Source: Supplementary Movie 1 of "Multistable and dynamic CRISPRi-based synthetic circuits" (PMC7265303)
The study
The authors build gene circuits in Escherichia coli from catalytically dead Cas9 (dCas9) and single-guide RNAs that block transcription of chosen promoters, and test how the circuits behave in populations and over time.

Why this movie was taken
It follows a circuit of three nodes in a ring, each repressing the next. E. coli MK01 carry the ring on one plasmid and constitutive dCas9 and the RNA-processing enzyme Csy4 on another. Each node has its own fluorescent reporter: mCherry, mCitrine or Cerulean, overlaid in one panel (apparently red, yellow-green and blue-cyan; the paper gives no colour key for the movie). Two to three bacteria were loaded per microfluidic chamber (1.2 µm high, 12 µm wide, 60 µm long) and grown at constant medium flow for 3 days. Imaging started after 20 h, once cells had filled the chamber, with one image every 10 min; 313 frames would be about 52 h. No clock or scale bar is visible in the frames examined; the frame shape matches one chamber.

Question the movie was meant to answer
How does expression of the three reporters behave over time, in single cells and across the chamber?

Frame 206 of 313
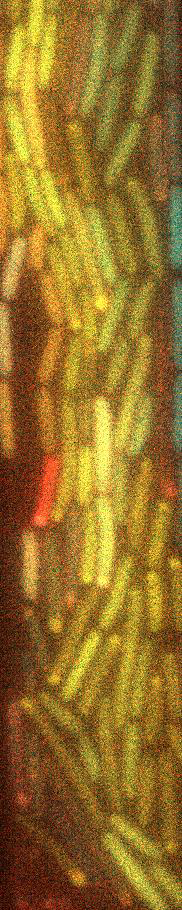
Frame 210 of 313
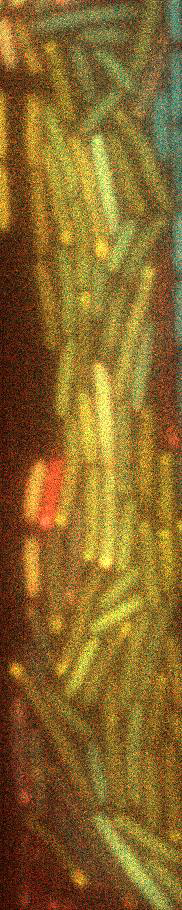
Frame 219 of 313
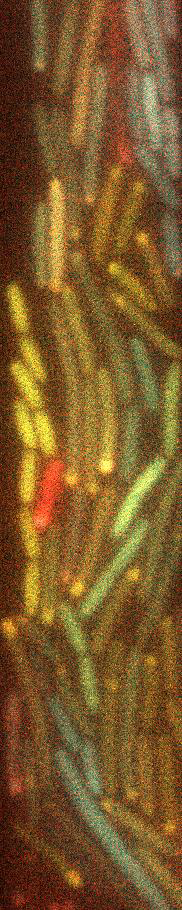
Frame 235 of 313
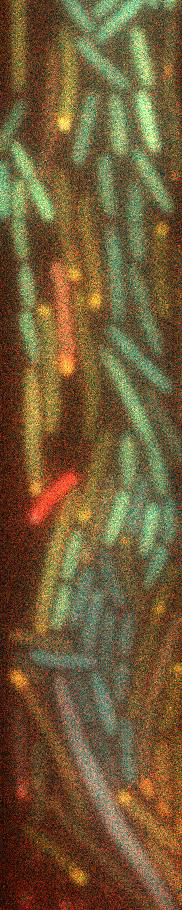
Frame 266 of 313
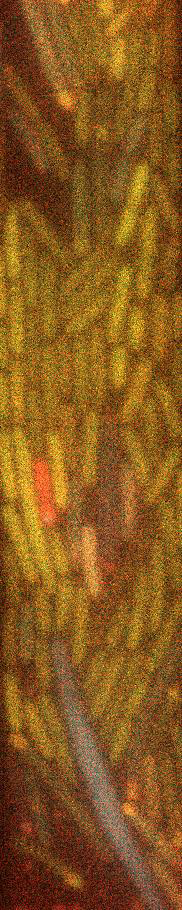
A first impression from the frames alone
One cell advances through the ring while elongating, then its reporter mixture nearly freezes when growth stops. Seen: a long cell at the end wall goes from mCitrine-tinted (about 206-210) to mainly Cerulean (214-223) to greyish-pink (232-241) while lengthening without visible division. It then stays greyish and hardly lengthens to frame 313, about 12 h, while neighbours pass mCherry, mCitrine, Cerulean and mCherry again. Unlike the mCherry cell that probably lysed, it keeps body signal throughout. Inference: this is a before-and-after test in a single cell, with phase advance halting together with growth, as a dilution-paced clock predicts. Loss of metabolism could stop both, so dilution is not proved.

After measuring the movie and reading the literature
Long cell stops growing; its colour cycle stalls
One long bacterium at the closed end of the chamber went through three reporter colours while its growth was fading, then stopped building up any of them at about the time growth nearly stopped, which looks as much like a general shutdown of the cell as a pause of its synthetic clock.

What cannot be tested comes first. There is one long cell, no viability marker, no other movie, and no way to stop growth while leaving transcription on. So whether the clock paused, or the cell simply shut down, is not settled.

What is seen: the cell is real and can be followed for 108 frames. Its growth fades from 34 %/h at frames 211-216 to 12 at 226, 5 at 236 and 2-3 from 241 to 266, ending near 275 at 19.2 um of visible length. Meanwhile mCitrine disappears by about 226, Cerulean crests at 235 and mCherry at 242, slightly before dividing neighbours (242 and 249). mCitrine is lost about four times faster than dilution allows over frames 216-226, as expected of a tagged reporter.

The 'freeze' needs correction. From 242 to 281 mCherry falls by about 40-60%, depending on background treatment, and Cerulean by about a quarter to a third, with almost no growth. The mixture is nearly flat only from 281 to 313. What is secure is that mCitrine never returns while mid-chamber goes through a whole mCitrine wave. Bleaching is unlikely for mCherry: 2 of 3 static objects show no loss over the same frames; the red cell supports this only to frame 254. Cerulean bleaching is untested.

I tested the growth-paced clock and my own first reading. mCherry net synthesis stays at 13-18 units/h at frames 222-238 while elongation falls about sixfold, so production did not scale with growth. But constant synthesis with the measured dilution reproduces that rise, so it is not evidence of phase advance either. Net accumulation of mCherry and Cerulean then ends within 40-80 min, at about the time elongation reaches 2-3 %/h, and mCherry does not keep rising although its repressing node appears off. That favours a general loss of expression (0.55) over a ring stalled with expression active (0.25). This remains inference.

Nearby static objects fit a stall in the loose sense that 0 of 4 passes through a Cerulean wave, but they are not strictly frozen, and some may be debris. Neighbours beside the cell double in about 90 min by eye, so the contrast in growth is smaller than the paper's mean pace suggests.

The paper shows population traces and a montage only; no arrested cell is discussed in the parts read. Growth-linked phase and non-advance under novobiocin are published for the protein repressilator (PMC6789134). What is left is one described cell: a known kind of case, of modest interest.

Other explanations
(1) Circuit stall: expression still active, but repressor complexes are not cleared without dilution or replication (inference; the paper's introduction says dCas9 leaves DNA slowly without replication). For: Y stays off; C persists. Against: Y is absent, so its repression of mCherry should be off and M should keep rising under active expression, yet M net synthesis goes negative from 246. Likelihood 0.25.

(2) Dilution-paced clock with phase velocity proportional to elongation. For: growth and new colour change end in the same window. Against: M production did not scale with elongation at frames 222-238, and the cell's crests are about 7 frames earlier than the neighbour box, although fading dilution could itself shift crests. Likelihood 0.1, within rival 1.

(3) mCherry bleaching. A red cell held M about 240-265 at its peak over frames 198-254, but its top-pixel mean then fell from 233 to 195 at 258-270, so it covers only part of the window. Over 240-286 a red speck stayed 88 -> 99 and a yellow pole rose 69 -> 95, but the orange pole fell 124 -> 98 as its surroundings fell 84 -> 70. 2 of 3 objects show no loss; bleaching is unlikely to explain a halving. Cerulean bleaching is untested.

(4) Light from neighbours. Flank-subtracted traces have the same shape. Rejected for the main course; the late Cerulean rise (73 -> 91, frames 280-311) is ambiguous.

(5) Leakage or focus loss. M falls 60% and C 33-37%, unequal, so not the sole cause.

(6) Plasmid loss or mutation: untested; unlikely as all three reporters had appeared.

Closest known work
Nearest: PMC6789134 (opened by keyword), repressilator 2.0 in the gut. Same: phase advances with growth of the population, and phase after bacteriostatic novobiocin matches expected non-growth. Differs: protein repressors, phase read from colony rings, no single cell followed through arrest. Left as new: one CRISPRi-ring cell followed frame by frame through fading growth, without a demonstrated mechanism.
PMC10656556 (opened by keyword), pneumococcal CRISPRlator. Same: CRISPRi ring followed in single cells, period 590 min, 11 divisions. Differs: cells with generation time over three times the median were discarded as non-growing.
PMC7265303 (source, opened).
Potvin-Trottier 2016 and Niederholtmeyer 2015: cited by the source, not opened; my title search for the former did not return it. They could hold a closer case.

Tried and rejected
Earlier reading, that phase steps outran growth: withdrawn as a main claim because the constant-synthesis null reproduces the mCherry rise. Comparison with the paper's mean pace (about six doublings in 4.5 h): dropped, since two neighbours became four between frames 212 and 221, about 90 min per doubling by eye, similar to or only slightly faster than the long cell then. Neighbour rates after 227 could not be tracked: cells still divide nearby to 244 but overlap. Automatic tip finding alone was noisy; a manual guide was used, agreement within about 0.7 um. Swelling after arrest: not supported, lower width 17-20 px throughout; upper width unreliable. Late Cerulean rise: ambiguous. Texture correlation: the right-hand patch is only 0.41-0.64 at frames 206-218 and growing mid-chamber reaches 0.67, so it separates static from growing tissue only in part.

